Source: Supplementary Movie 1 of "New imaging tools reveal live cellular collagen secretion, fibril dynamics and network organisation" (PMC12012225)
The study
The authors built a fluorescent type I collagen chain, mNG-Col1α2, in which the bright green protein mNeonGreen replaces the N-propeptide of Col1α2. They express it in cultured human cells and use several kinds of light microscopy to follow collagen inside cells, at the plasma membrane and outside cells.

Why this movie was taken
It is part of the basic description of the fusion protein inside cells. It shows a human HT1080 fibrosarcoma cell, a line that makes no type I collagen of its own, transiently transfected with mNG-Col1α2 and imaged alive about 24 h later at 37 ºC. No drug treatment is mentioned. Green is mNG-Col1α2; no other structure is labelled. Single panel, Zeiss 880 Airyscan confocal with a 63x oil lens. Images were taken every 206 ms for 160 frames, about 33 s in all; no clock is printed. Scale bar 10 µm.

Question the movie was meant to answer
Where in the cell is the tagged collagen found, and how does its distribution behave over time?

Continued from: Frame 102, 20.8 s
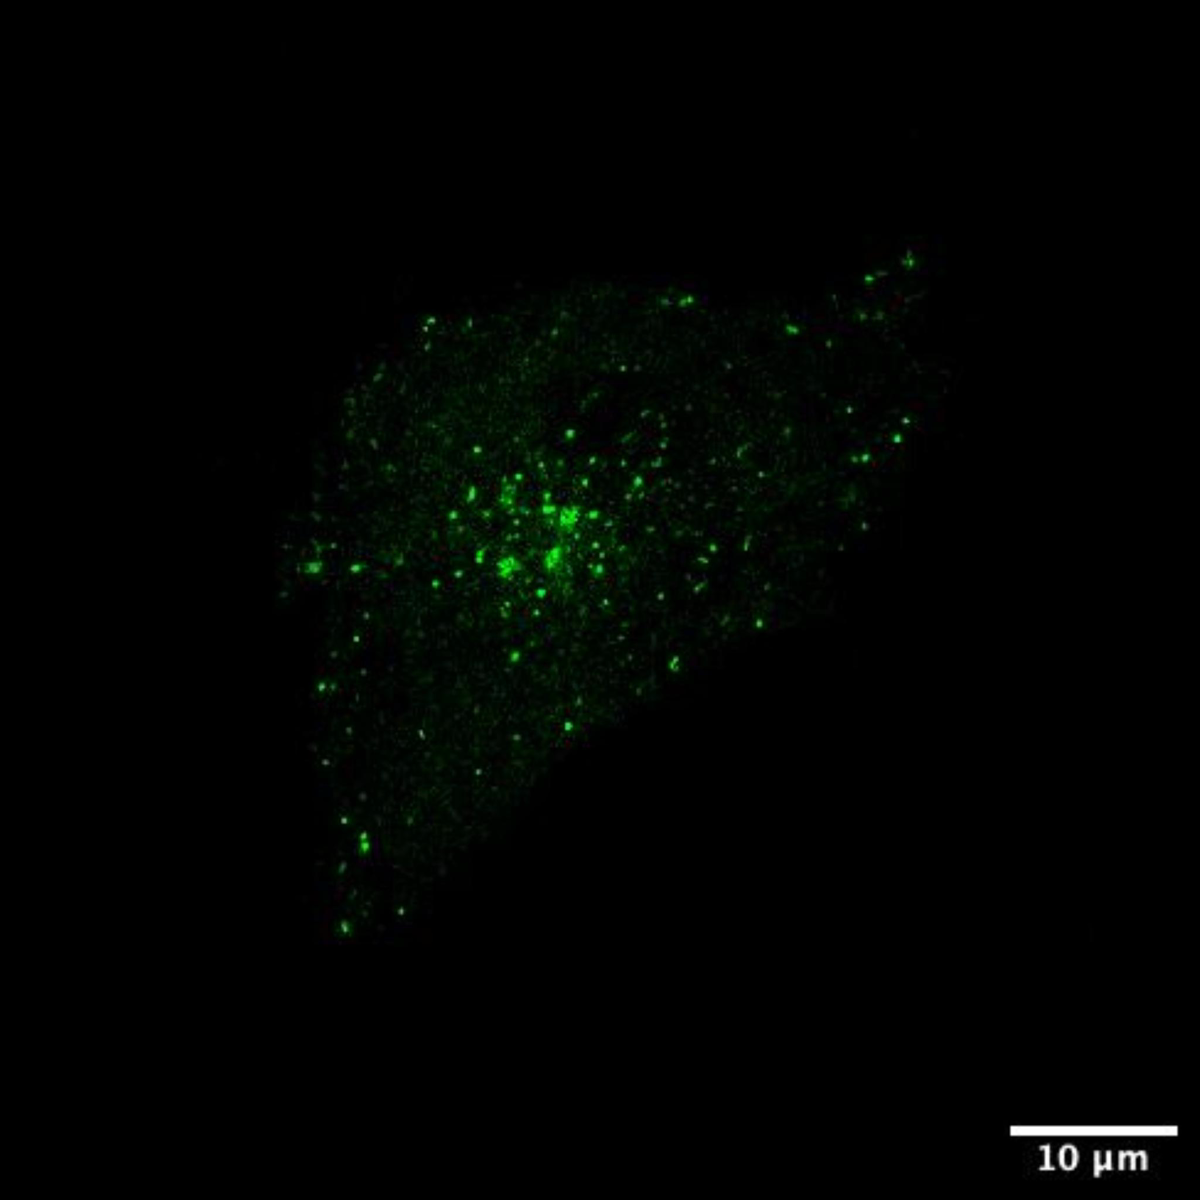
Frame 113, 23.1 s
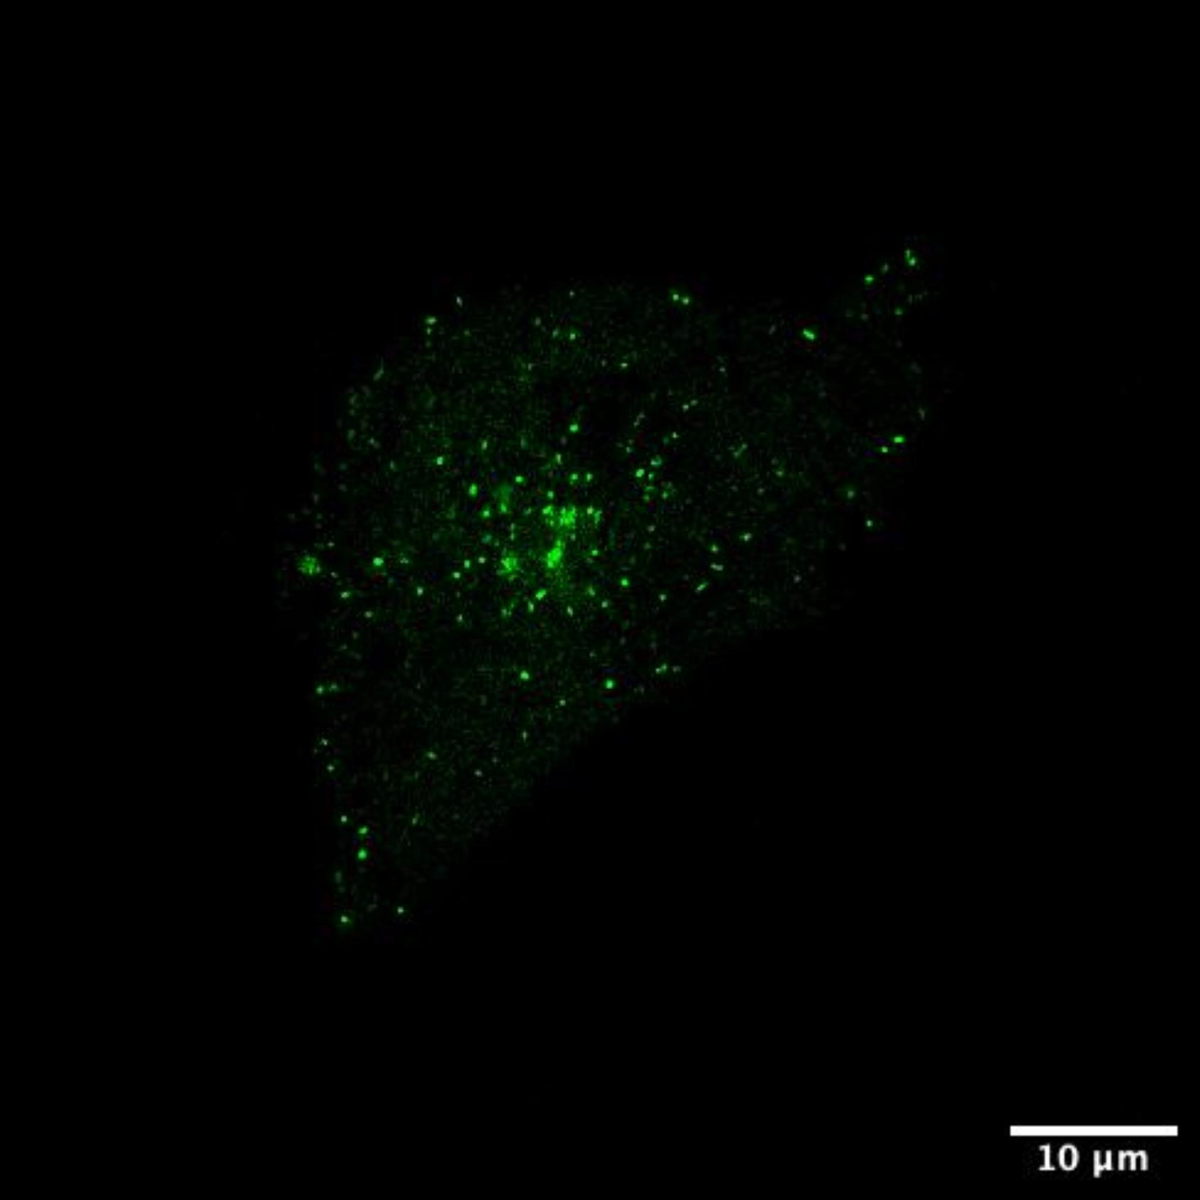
The cell keeps outward mNG-Col1α2 runs ahead of inward ones by about three to one and restarts vesicles that had parked. At the concave edge, a bright punctum barely moves for almost a second. It then runs along the margin toward the far lobe, covering about 3 µm in 1.4 s (roughly 2 µm/s), so arrest at the edge there was a reversible pause rather than commitment to secretion. This fits motor re-engagement on a microtubule parallel to the margin. From the lower extension, another punctum travels about 4 µm along the opposite margin at 1.8 µm/s, passing a stationary one without being captured. The punctum below the cluster starts late, creeping outward by about 1.2 µm.

At the margin opposite the far lobe, another punctum travels about 1.4 µm inward in the first second, probably on dynein, then stops. Behind it, a marginal structure broadens into a grainy patch over 1 µm wide, perhaps clustered vesicles or a focus change.

Farther along the concave edge, one stationary punctum fades by about 22.3 s. Exocytosis is possible, but without a visible spread of signal, leaving focus explains it equally well. The central bodies stay anchored.

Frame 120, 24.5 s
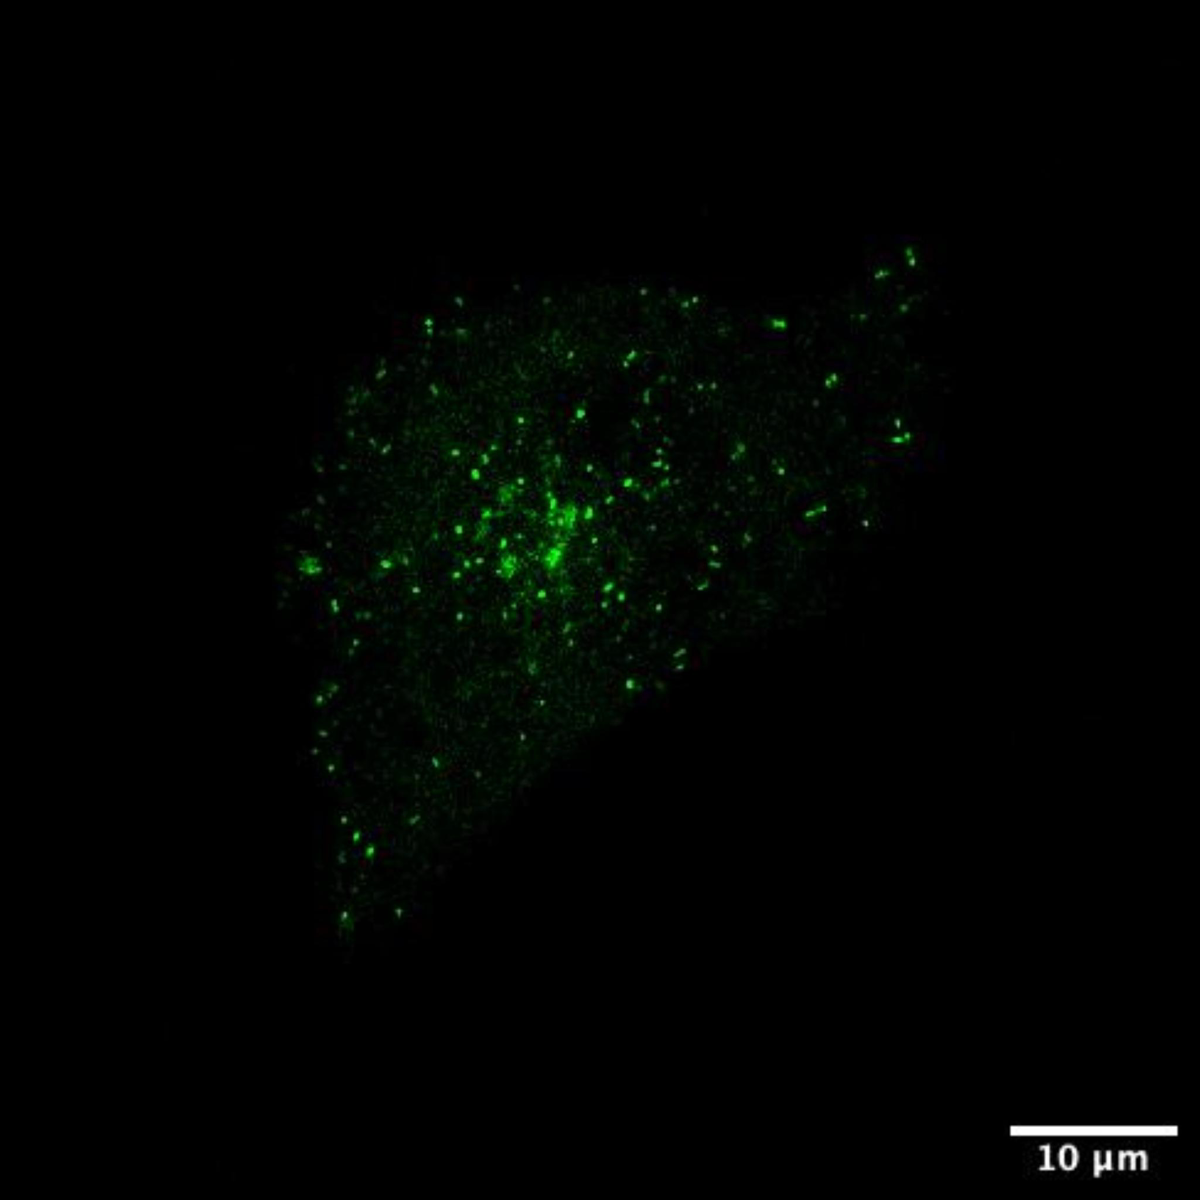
The cell moves mNG-Col1α2 mainly outward from its centre and along its margins, while the three central bodies stay anchored. Between the cluster and the upper margin or far lobe, several puncta advance 1–1.6 µm outward on nearly parallel paths at about 1 µm/s, probably on kinesin.

At the upper margin, an elongated carrier sits almost still for about half a second. It then runs from the far-lobe side toward the cell body at roughly 2 µm/s, covering about 2 µm in all, as if a motor, probably dynein, engaged after a pause. Beside the cluster, a bright punctum also starts late and slides about 1 µm past it toward the far-lobe side, without approaching the central bodies. One at the concave edge moves steadily toward the far lobe, about 1.2 µm at 0.8–0.9 µm/s.

The punctum that had crept outward below the cluster dims sharply by 23.9 s, leaving only a faint, broader signal nearby. Having appeared abruptly earlier, it is probably leaving focus, though exocytosis cannot be excluded.

The grainy patch at the margin opposite the far lobe persists in place, favouring a stable cluster over a brief focus change. The lower-extension pair shifts but stays distinct.

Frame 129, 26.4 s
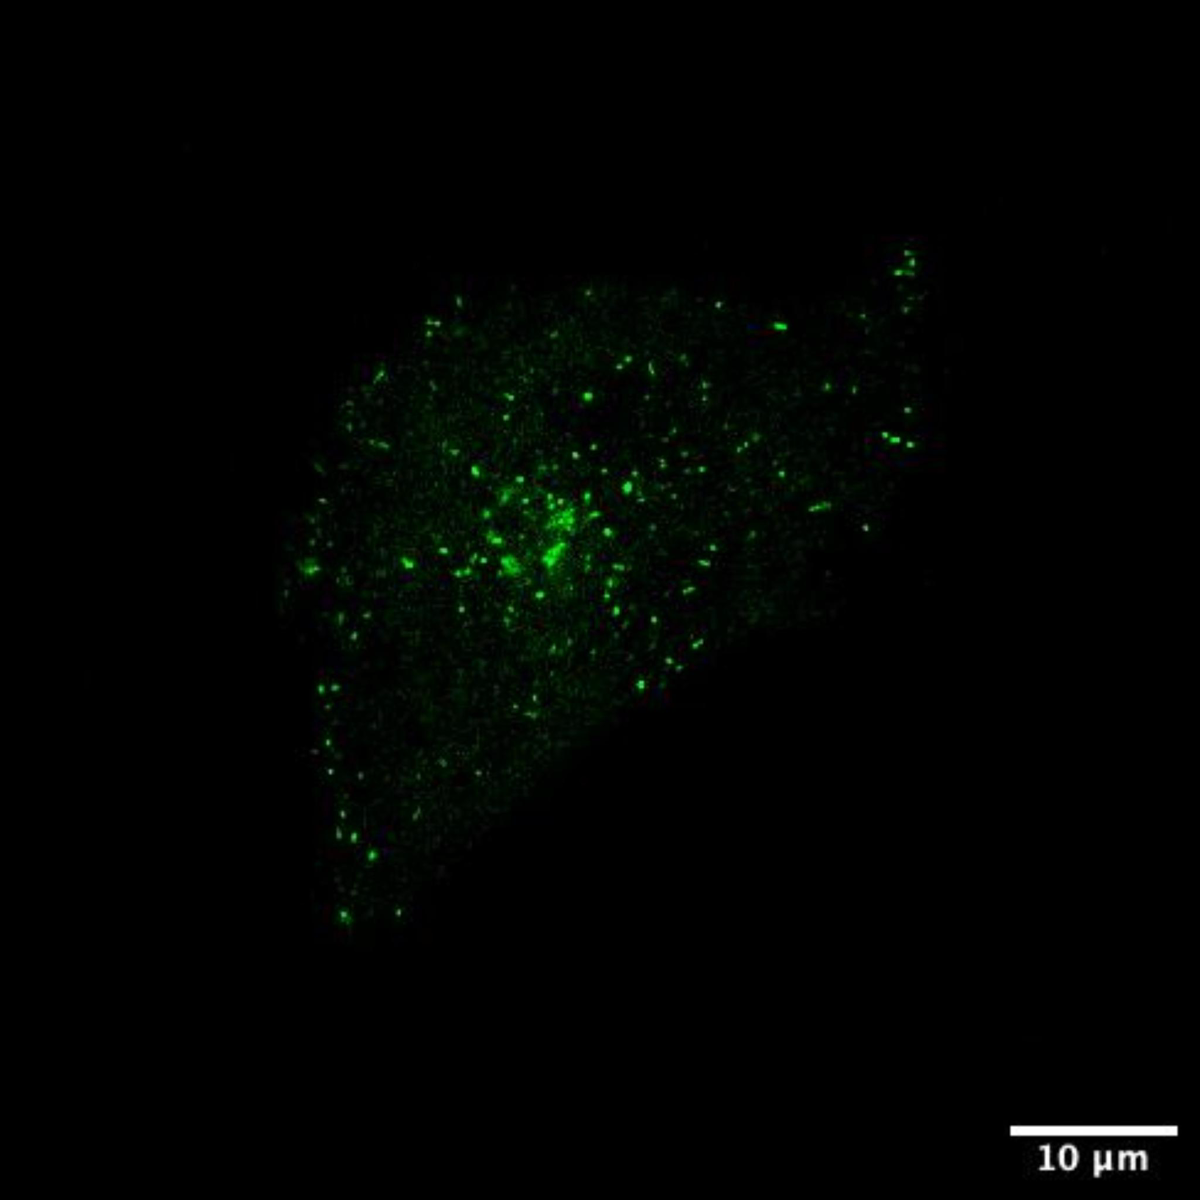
The cell releases and arrests individual mNG-Col1α2 vesicles within traffic that still runs mostly outward. Above the cluster and toward the far lobe, at least six puncta advance 1–2 µm outward at 0.8–1.1 µm/s, while a few return inward beside them, as expected when opposed motors share a microtubule array.

Below the cluster, a bright punctum reappears by 24.8 s where only a faint, broader signal remained. It then runs outward by about 2.3 µm at nearly 2 µm/s. If this is the punctum that faded earlier, the fading was a focus change rather than exocytosis, and the run fits kinesin engagement.

On the side of the cluster facing the grainy patch, a punctum sits still briefly, moves about 1.3 µm inward by 25.6 s, then stops, probably after a dynein-driven run. At the concave edge an elongated signal runs about 1.7 µm toward the far lobe in a second. In the far lobe, by contrast, an elongated carrier about 1.3 µm long shuttles back and forth by about 1 µm with little net travel, as if opposing motors or a flexible tether held it. The one that recently ran along the upper margin stays parked. The central bodies keep their places.

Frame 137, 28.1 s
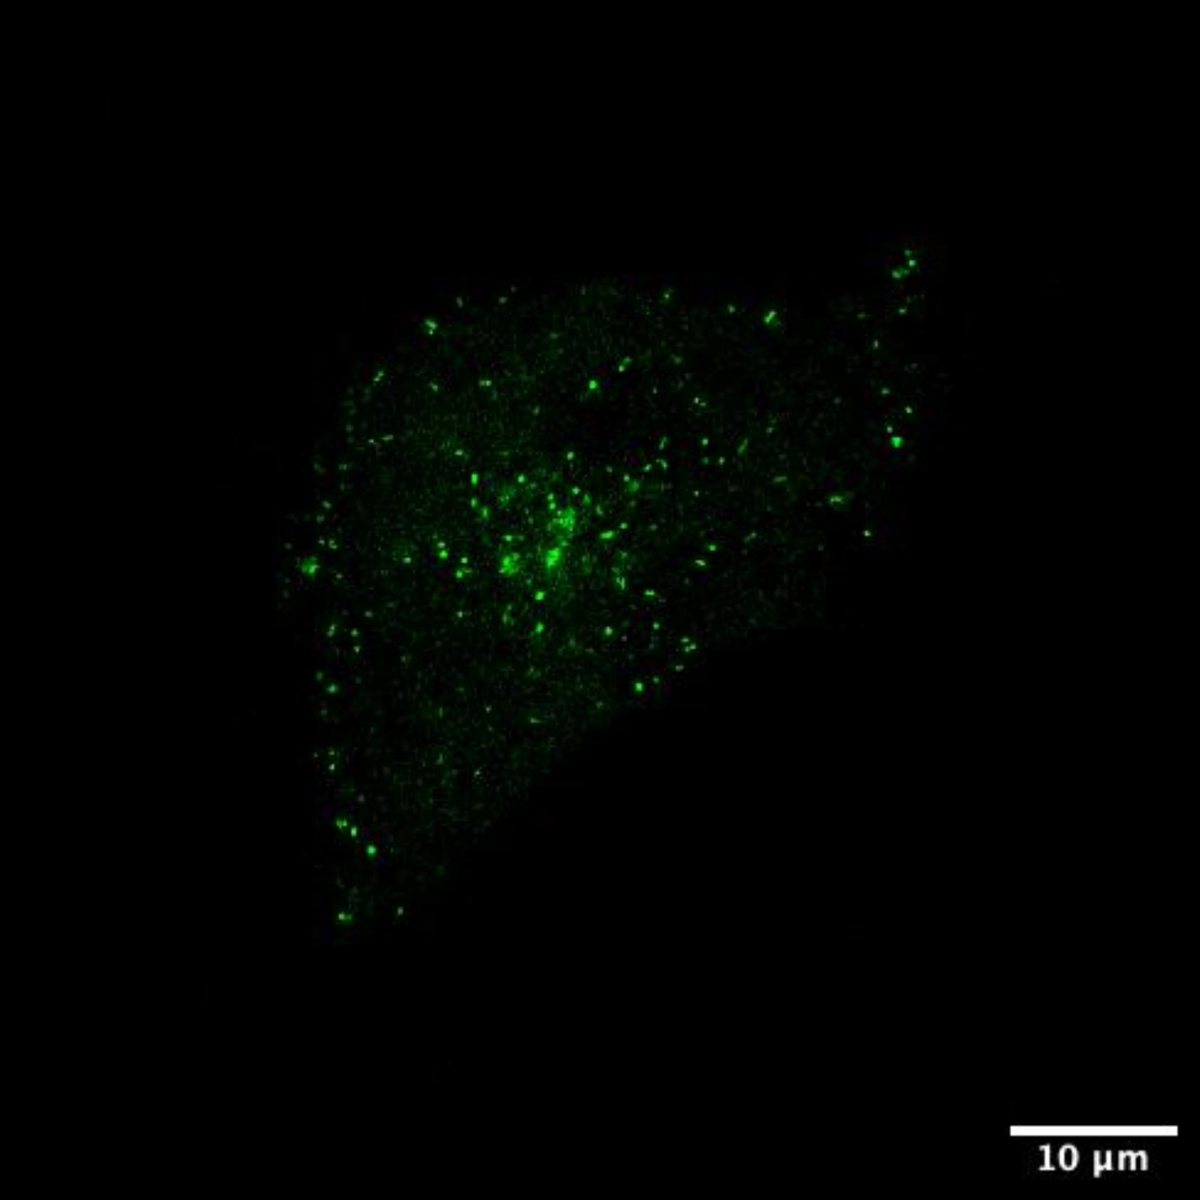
The cell sends mNG-Col1α2 outward in more than three runs for each inward one, while restarting a vesicle parked beside its centre. On the side facing the grainy patch, the punctum that recently stopped after its inward run barely moves until about 27.0 s. It then runs inward again at roughly 2–3 µm/s and ends beside a nearly stationary neighbour. The earlier stop was thus another reversible pause, and the renewed run fits dynein re-engagement. Two signals remain discernible there at 28.1 s, so fusion is not shown. Between the cluster and the concave edge, a second carrier heads inward, about 2.4 µm at 1.5 µm/s.

Toward the far lobe, a bright punctum near the cluster elongates by 26.6 s and is then replaced by separate, dimmer puncta, one of which moves off outward. Fission of a tubular carrier is possible, though overlapping vesicles moving apart would look the same.

The elongated carrier in the far lobe stops shuttling and advances about 1.1 µm toward the outer margin at roughly 0.7 µm/s. The far-lobe row gathers late into one compact signal, another reversible-looking encounter. Puncta in the lower extension hardly move, and the central bodies stay anchored.

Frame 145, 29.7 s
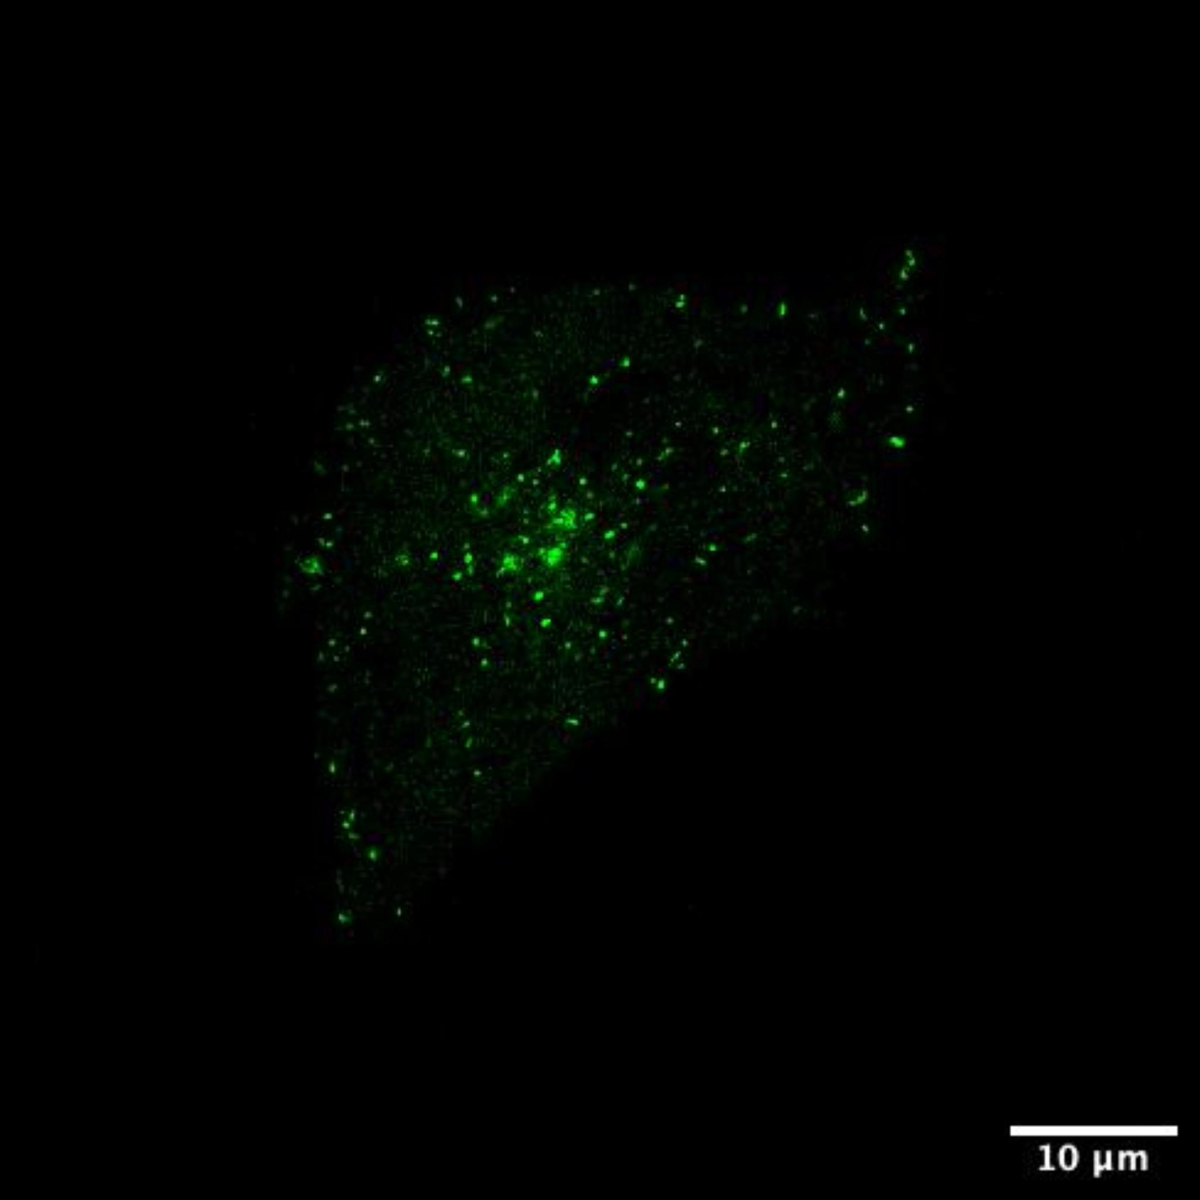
The cell speeds up part of its mNG-Col1α2 traffic: brief runs above 1 µm/s are commoner here than earlier, and several lead inward. One punctum from the direction of the lower extension turns inward and covers about 2 µm in under a second, another above the cluster returns about 2.7 µm at 1.9 µm/s, and the carrier crossing from the concave edge toward the cluster continues without stopping. These fit dynein, although outward runs still outnumber inward ones.

A bright punctum parked at the concave edge moves toward the far lobe at an even 0.7–0.8 µm/s, covering about 1.3 µm. It reaches a fainter, nearly stationary neighbour and seems to pass it. In the far lobe, the elongated carrier glides on at about 0.9 µm/s and ends visibly curved near the outer margin, favouring a flexible tubule bending along a curved track, though two adjoining vesicles could look the same.

Beside the cluster, a punctum runs about 1 µm in 0.4 s, overlaps a stationary neighbour at 28.4 s, then leaves it behind and continues inward; the two are separate again by 28.8 s. So a meeting need not end in capture or fusion. The grainy patch and the extension's tip punctum stay put.

